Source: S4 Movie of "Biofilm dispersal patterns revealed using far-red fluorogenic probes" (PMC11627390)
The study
The authors label Vibrio cholerae with a fluorogen-activating protein (FAP) that lights up a far-red dye without needing oxygen, and film biofilms for many hours to study how cells leave them (dispersal), in wild type and in mutants.

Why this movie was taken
It shows one representative biofilm of the ΔlapG mutant, to be compared with wild type and other mutants. lapG encodes a periplasmic protease that cuts outer-membrane adhesins mediating cell-surface, and possibly cell-cell, attachment. All cells constitutively make the FAP dL5 in the periplasm and are labelled with the dye MG-2P (magenta), so the signal marks the cell periphery; it is not specific to biofilm cells. Left: one x-y slice. Right: x-z projection (side view). Spinning-disc confocal, 100× objective, static culture in a glass-bottom well at 30 °C; the study took z-stacks every 10 min. The printed clock runs from 00:00 to 14:00 h; whether zero is the start of imaging or peak biomass is not stated for this movie. Scale bar 10 µm (left panel).

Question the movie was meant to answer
Without LapG, how do the biofilm's size, shape and cell positions change over time, if at all, and where?

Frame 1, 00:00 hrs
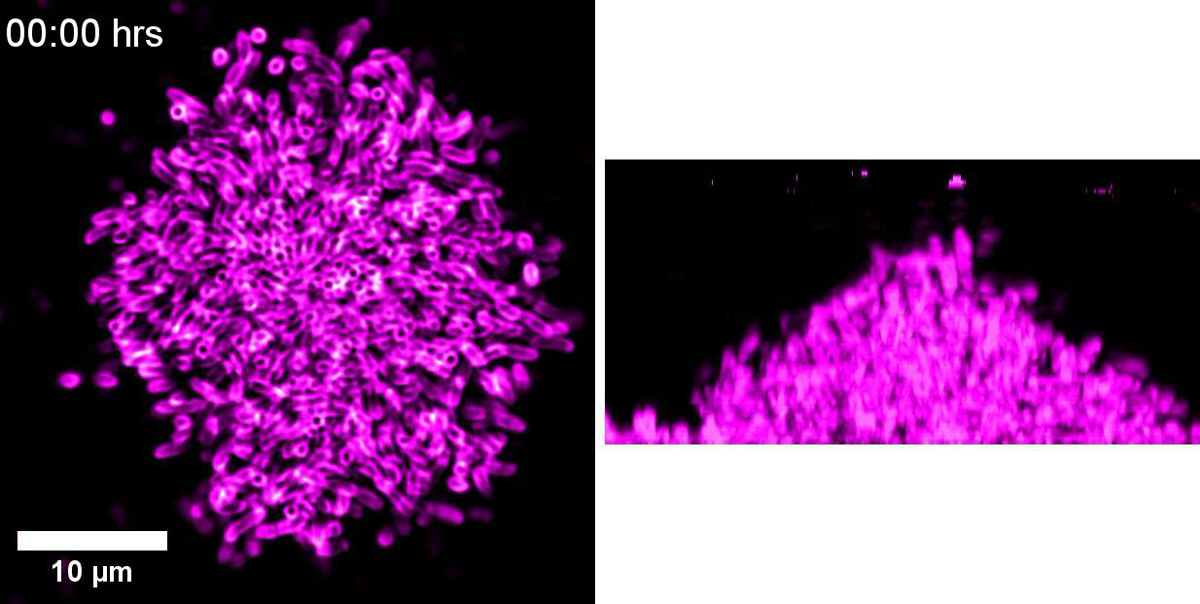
The colony is a mature *Vibrio cholerae* biofilm, a clonal-looking cluster of curved rods held together and to the glass. In other work, the glue is a secreted matrix of VPS polysaccharide and proteins such as RbmA, Bap1 and RbmC, plus large outer-membrane adhesins (FrhA and CraA). High c-di-GMP keeps LapD holding the periplasmic protease LapG inactive; when c-di-GMP falls, for example on starvation, LapG is freed and clips the adhesins, helping cells leave. These cells lack LapG, so the adhesins should stay in place. The movie asks whether the biofilm can still disperse, and which cells go or stay.

At this point the biofilm is dense and intact, about 30 µm across in the slice and dome-shaped in side view, with no cavity or thinned zone. The dL5–MG-2P signal in the periplasm outlines each cell. Many central cells appear as small rings, so they stand nearly upright, while those at the rim tilt and splay outward, an order that in other studies arises from growth pushing against surface attachment. A few cells lie just off the rim, and others form a low layer on the glass beside the dome. One frame cannot show whether these are leaving, arriving or simply attached there.

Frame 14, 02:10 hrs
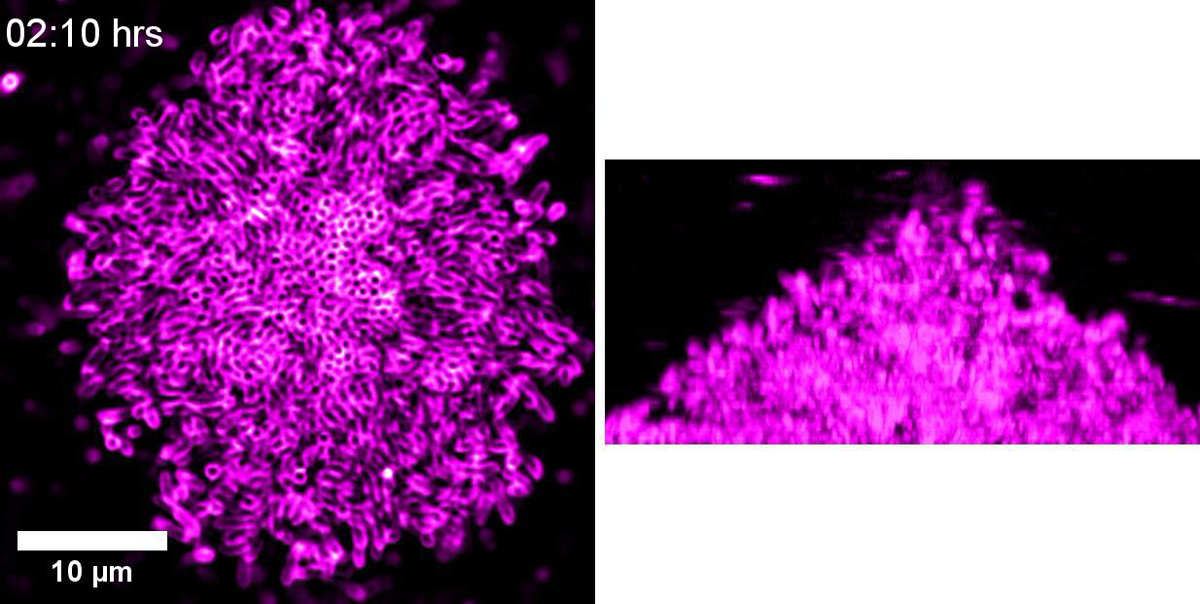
The biofilm is still growing, so at this stage it is gaining biomass rather than dispersing. Over about two hours the colony spreads gradually, from roughly 32 to 36 µm across in the slice, while its peak rises by about a fifth and its flanks fill out. Division inside a matrix that holds daughters together would produce this upward and outward expansion. Together these changes imply about half as much volume again, in a time when well-fed *V. cholerae* could double several times, which suggests that nutrients are becoming limiting, although some daughters could also be leaving.

The core packs more tightly: dark gaps between its cells nearly close, and its upright cells stand out as a group of periplasmic rings, consistent with neighbours pressing together as they grow. Growth also pushes cells past one another, so the pattern of outlines is largely replaced within an hour. Many cells look shorter than before, perhaps from division outpacing elongation, though tilt also alters their outlines.

A few more cells appear around the colony, with sparse streaks above its slopes that probably come from cells moving during the z-stack. They could be shed cells or a growing planktonic population. No hollow or retreating edge accompanies them, so the effect of losing LapG is not yet tested.

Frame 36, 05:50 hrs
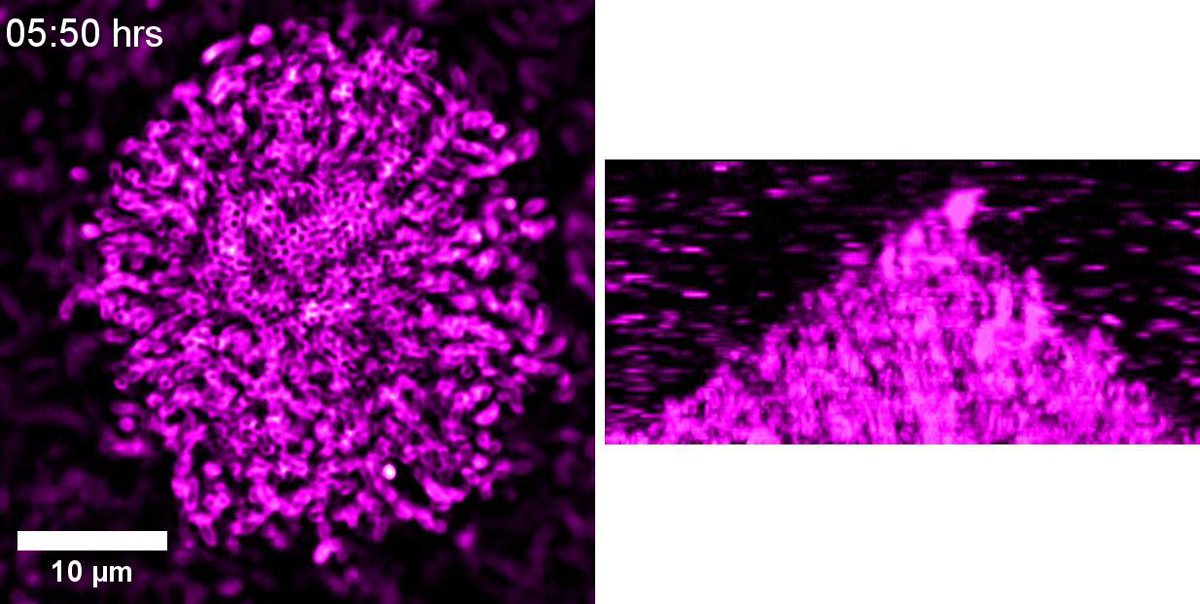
Net growth has stopped, and the biofilm is losing ground slowly while it loosens throughout. From its greatest extent at about 02:30, its area in the slice falls by roughly 7% and its side-view outline by about a tenth, most of the latter by 04:00. The rim changes from closely packed rods to shorter, plumper-looking cells separated by gaps. Free-cell streaks in the surrounding fluid multiply over the same period, as departure would predict, though planktonic division could add many of them.

The core loosens too. Patches of small periplasmic rings survive, but gaps that were almost closed at 02:10 now make up about a fifth of the central area, and other core cells are tilted and irregular. The smaller outlines would fit cells dividing without regrowing as nutrients run out, so gaps can open without departure. The peak stands at roughly its former height, now capped by a brighter cluster.

Some cells probably leave, so losing LapG does not lock every cell in place. Yet the retreat is small: in the study's wild-type movie, the colony's area in the slice falls over the same clock hours to about a third of its peak. That contrast fits intact adhesins slowing escape, though each strain is represented by a single biofilm.

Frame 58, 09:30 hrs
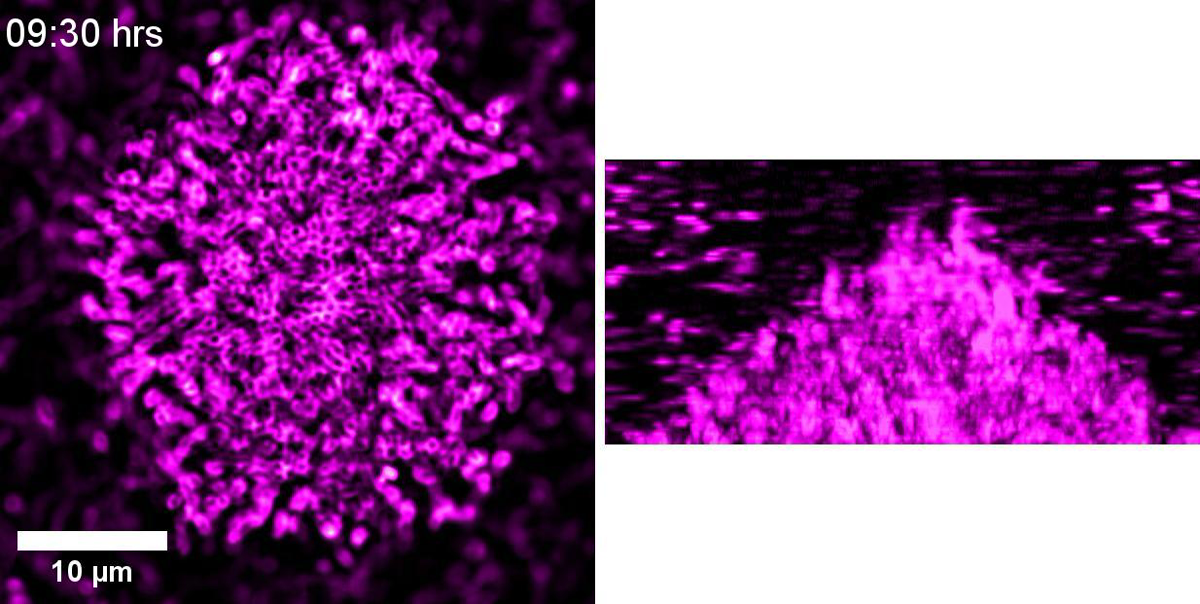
The biofilm has locked into place, so the slow loss suspected at 05:50 has stalled or is balanced by division. Its area in the slice stays within a few per cent for more than three and a half hours, and most cells keep their positions: the pattern of outlines now changes little over an hour, in the core and in the rim, whereas during growth it was largely replaced in that time. The end of growth removes the pushing, and attachment holds the cells that remain.

The clearest loss is at the apex. The bright, compact cap, already indistinct at 06:10, is there at 06:30 and missing at 06:40, leaving a ragged tip roughly 1 µm lower. That cap could have detached or spread.

The core becomes no looser: the gaps that opened before 05:50 remain, and patches of upright periplasmic rings persist at 09:30. Dark gaps also persist between splayed rim clusters.

Free cells remain abundant around the dome, so a planktonic population coexists with a retained one. Adhesins left uncut without LapG would fit this retention, probably alongside matrix that still holds. In the wild-type movie, only a reduced core remains through these hours, so the difference lies in how much of the colony is kept.

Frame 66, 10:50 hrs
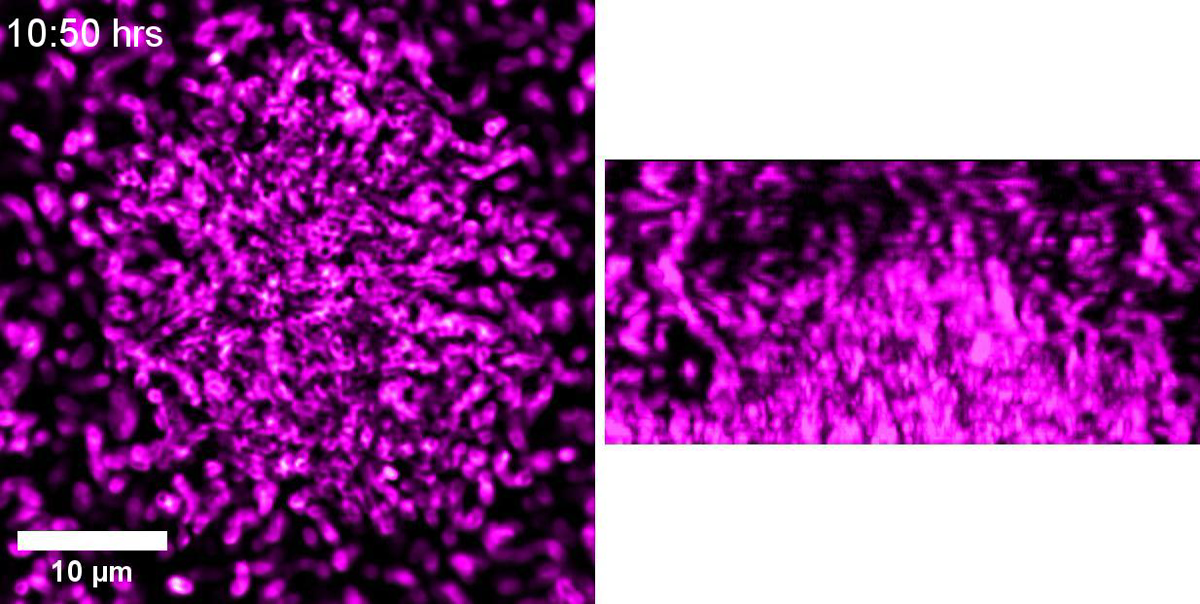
The free cells around the biofilm abruptly stop swimming, after an hour in which the dome itself barely changed. Until 10:30 they leave horizontal streaks, as fast movers do during a z-stack. By 10:40 those outside the rim are resolved as individual rods and rings, and by 10:50 they crowd the fluid to the top of the side view. None can be matched from one time point to the next, so they are still drifting freely rather than stuck together; the upright strands in the side view are probably drifting cells caught in successive planes.

Mass departure fits poorly, since the dense dome and several rim clusters keep their places beneath the crowd. Slow cells fill more planes of a stack than fast ones, so much of the apparent crowding needs no new cells, although settling or some shedding could contribute.

The arrest does not depend on losing LapG, because the same switch appears at about 09:40 in the wild-type movie, at about 09:20 in the straight-swimming ΔcheY mutant and between 08:50 and 09:30 in ΔrbmB. Falling energy for the flagella, for instance as nutrients or oxygen run out, is my guess.

The apex is now hard to separate from this crowd, and the core's gaps widen slightly as its rings blur, so some internal loosening is possible. Crowding around the biofilm should not be counted as its growth.

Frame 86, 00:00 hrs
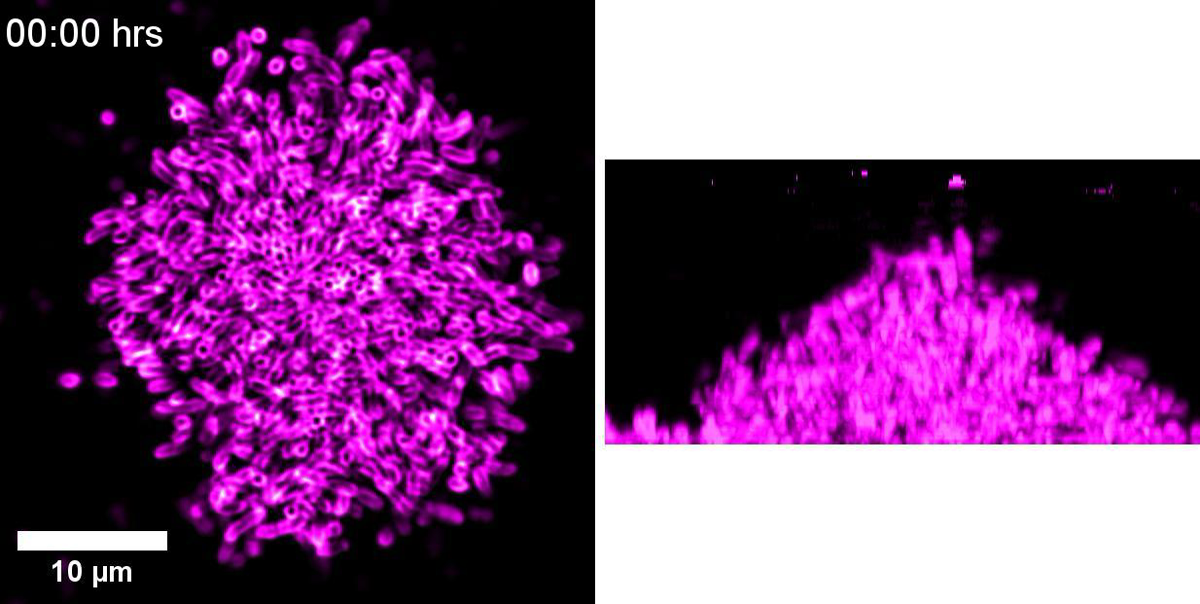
The ΔlapG biofilm keeps a dense, anchored core through 14:00, with no cavity or collapse, while the cells around it drift. The current frame is the movie restarting at its first time point, so the suddenly clear fluid and elongated, ordered cells are not dispersal or recovery.

The cells outside take up a new arrangement at every time point, whereas the pattern inside the colony is nearly unchanged over an hour. The crowd is therefore a suspension of weakly motile or non-motile cells, with no sign that it is linked to the biofilm. Fainter streaks return briefly above the dome, for example at 12:10 and 13:00, but the swimming of earlier hours does not resume.

The part that stays in place is about 31–32 µm across in the slice, close to the colony's starting width and somewhat narrower than before the crowd formed, so a thin outer layer and the ragged apex were probably lost or loosened. Inside, short, randomly tilted outlines replace long, splayed rods and upright rings. Starved cells dividing without regrowth, scattered departures and a softening matrix could all contribute, although cells that hold their places so well argue against much softening. Retention despite lost order fits uncut adhesins still tethering cells.

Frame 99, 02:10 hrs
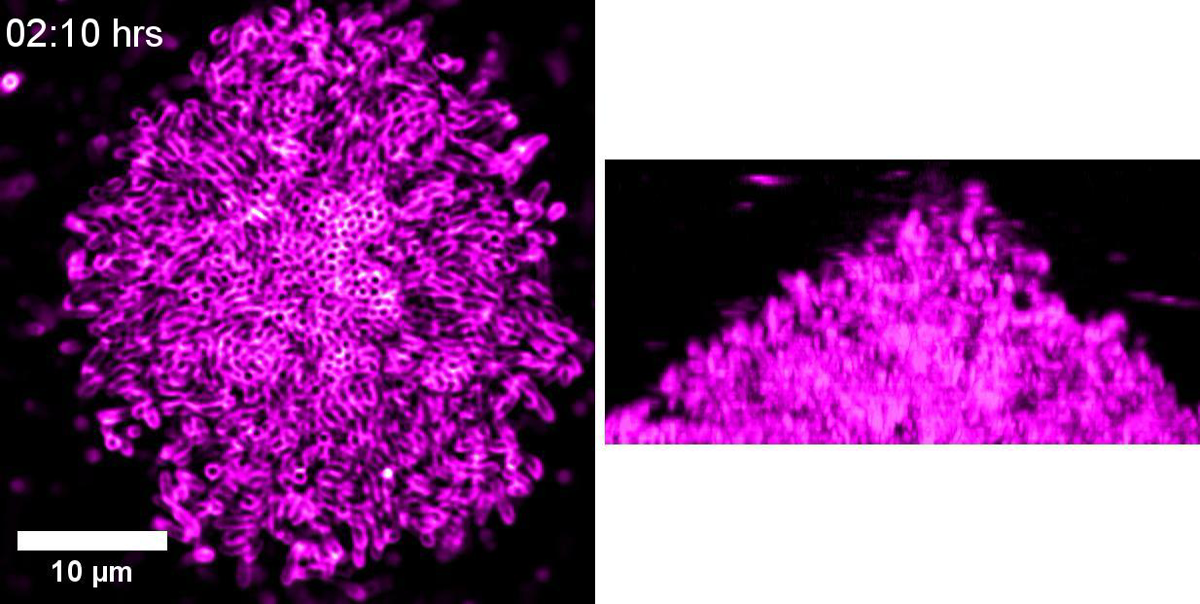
The biofilm is adding cells faster than it loses them. This is the movie's second pass through these hours, so it repeats the growth noted before and is not recovery after 14:00. Spread from about 32 to 36 µm, with a peak roughly a fifth higher, implies around half as much volume again. Because the rods also become visibly shorter, cell number probably rose more than that, fitting division that outpaces elongation as nutrients run low.

The apex rises steadily, fastest in the first half hour, with upright cells standing proud before the peak fills in around them. The core's tight periplasmic rings sharpen throughout and its gaps nearly close, as expected if crowding holds cells upright.

Streaks over the slopes first appear at about 01:20 and are still sparse at 02:10. A cell or small group jutting from one flank from 01:30 to 02:00 is gone by 02:10; it may have left, though a passing cell could look similar. Any such early loss is outweighed by growth, so it says little about LapG.

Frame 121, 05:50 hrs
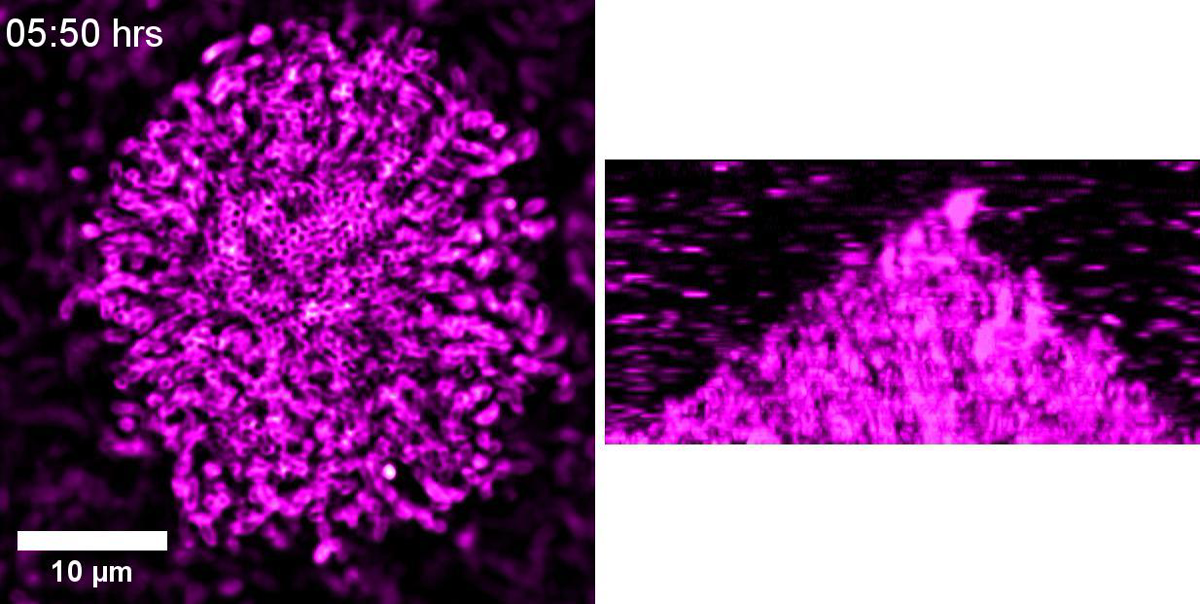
On this second pass through these hours, the biofilm turns from growth to a slow retreat, and the turn comes early. It is largest at about 02:30; its side-view outline then shrinks by nearly a tenth by 04:00, with one low flank thinning from about 6 to 4 µm by 03:30, and the decline slows afterwards. The rim keeps its slender rods until about 03:20, then shows shorter, plumper cells separated by gaps. Free cells multiply over the same hours, with streaks spread throughout the fluid rather than concentrated near the dome. Well-mixed swimmers would look like this whether they were born in the fluid or shed from the rim.

Gaps alone are weak evidence of departure, because starved cells that shrink and round up could open similar gaps while staying attached. The thinning flank is better evidence of loss, though it is small.

Gaps open steadily inside the core as well, while patches of tight rings persist. At the same time, cells stop being pushed past one another: the pattern of outlines, mostly replaced within an hour at 02:10, largely survives an hour by 05:50. A compact cluster stands out on the apex from about 04:30, from regrouped or newly attached cells. Net loss is limited, consistent with uncut adhesins but not proof of their role.

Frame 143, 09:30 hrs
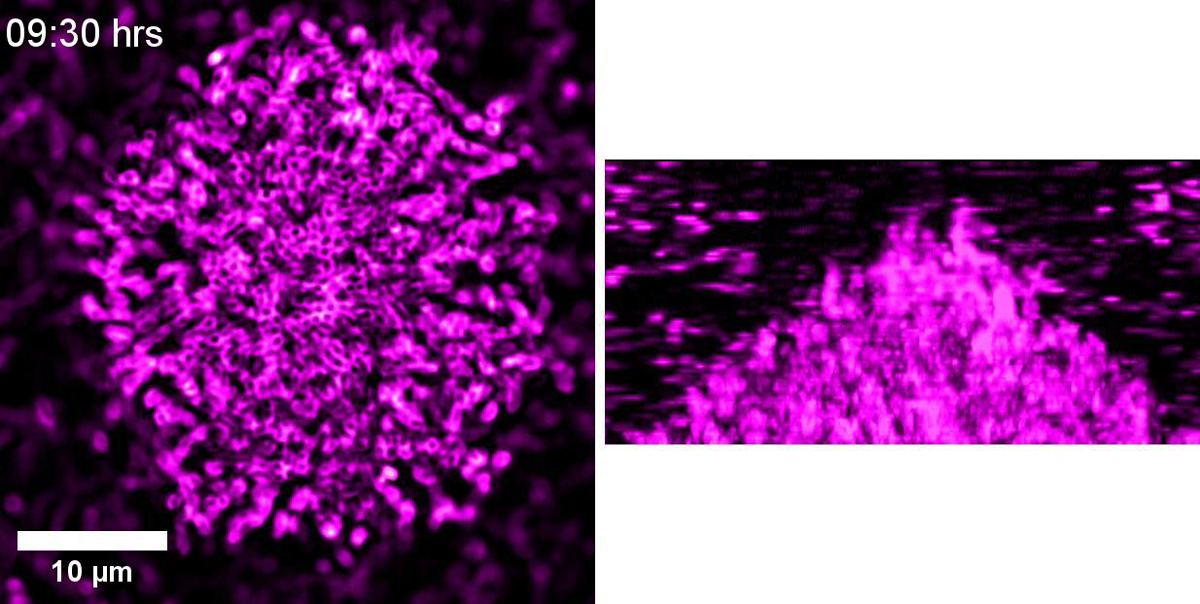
The biofilm is in a holding phase: individual cells stay where they are for hours, which is more direct evidence of retention than a steady outline. An unusually bright cell inside the lower rim, first bright at about 01:50, keeps its place to within a fraction of a micrometre through 09:30, and an elongated cell at the opposite edge also stays. A bright group within one flank keeps its position and height. Rim clusters shift at their tips but keep their roots, so attached cells seem to be pivoting on a stable base.

Exchange is limited to exposed surfaces. The apical cap is lost between 06:30 and 06:40, while ragged projections later form there, perhaps from captured or rearranged cells. The core neither tightens nor loosens further, and patches of upright periplasmic rings persist through 09:30.

Uncut adhesins could supply these anchors, but intact matrix would look the same. The reduced core that remains in the wild-type movie, where LapG is present, is just as fixed in place. Firm anchoring of the cells that stay is therefore not special to this mutant; what differs is how many stay.

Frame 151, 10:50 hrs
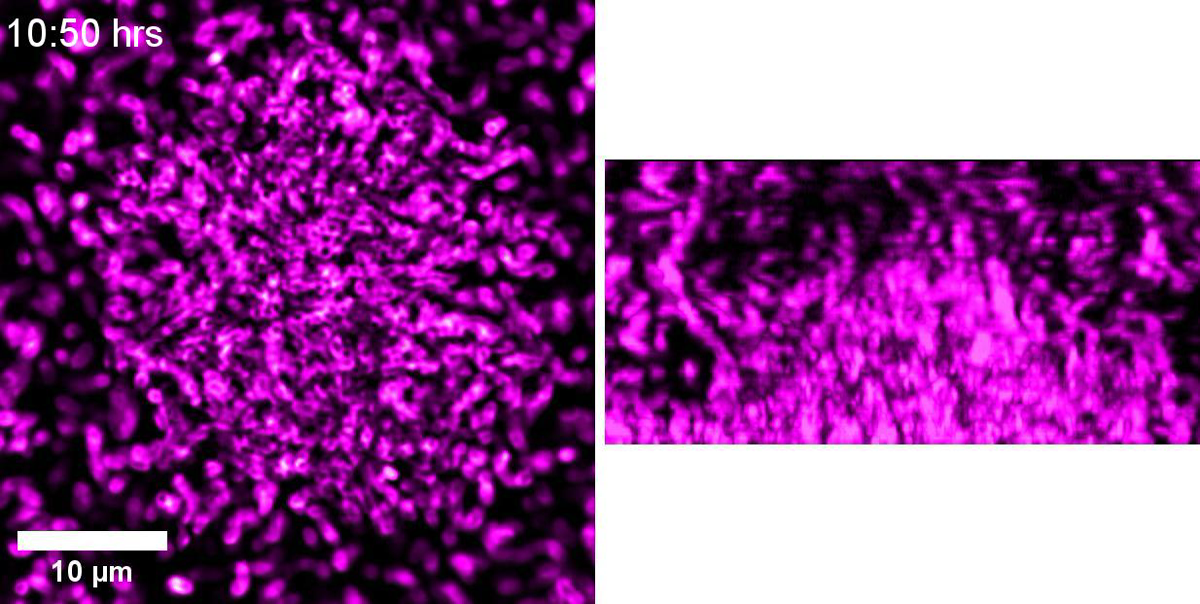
The biofilm's anchored cells stay put while the swimmers around them abruptly lose speed. Until 10:30 the free cells leave only smears and streaks; by 10:40 they are resolved as separate rods across the fluid, and by 10:50 they line the glass. Slowed cells span several planes of a z-stack and so fill the side view more than fast swimmers, though settling or some shedding may still contribute. They change places completely between time points, so they drift rather than stick.

Starvation or lack of oxygen draining the energy for flagella is the likeliest cause, though still a guess. Adhesive contact through uncut adhesins is a poor explanation, because wild-type, ΔcheY and ΔrbmB cells stop swimming in the same way, about an hour earlier on their own clocks.

A bright cell at one rim edge and a ring-tipped cluster across the colony remain in place through 10:50, so the rim has not simply dissolved into the crowd. In the core, patches of periplasmic rings are still evident at 10:40. Their blurring at 10:50, with gaps slightly wider, could be real loosening, a change in the cells themselves or out-of-focus light from the crowd. Retention still fits uncut adhesins without proving their role.

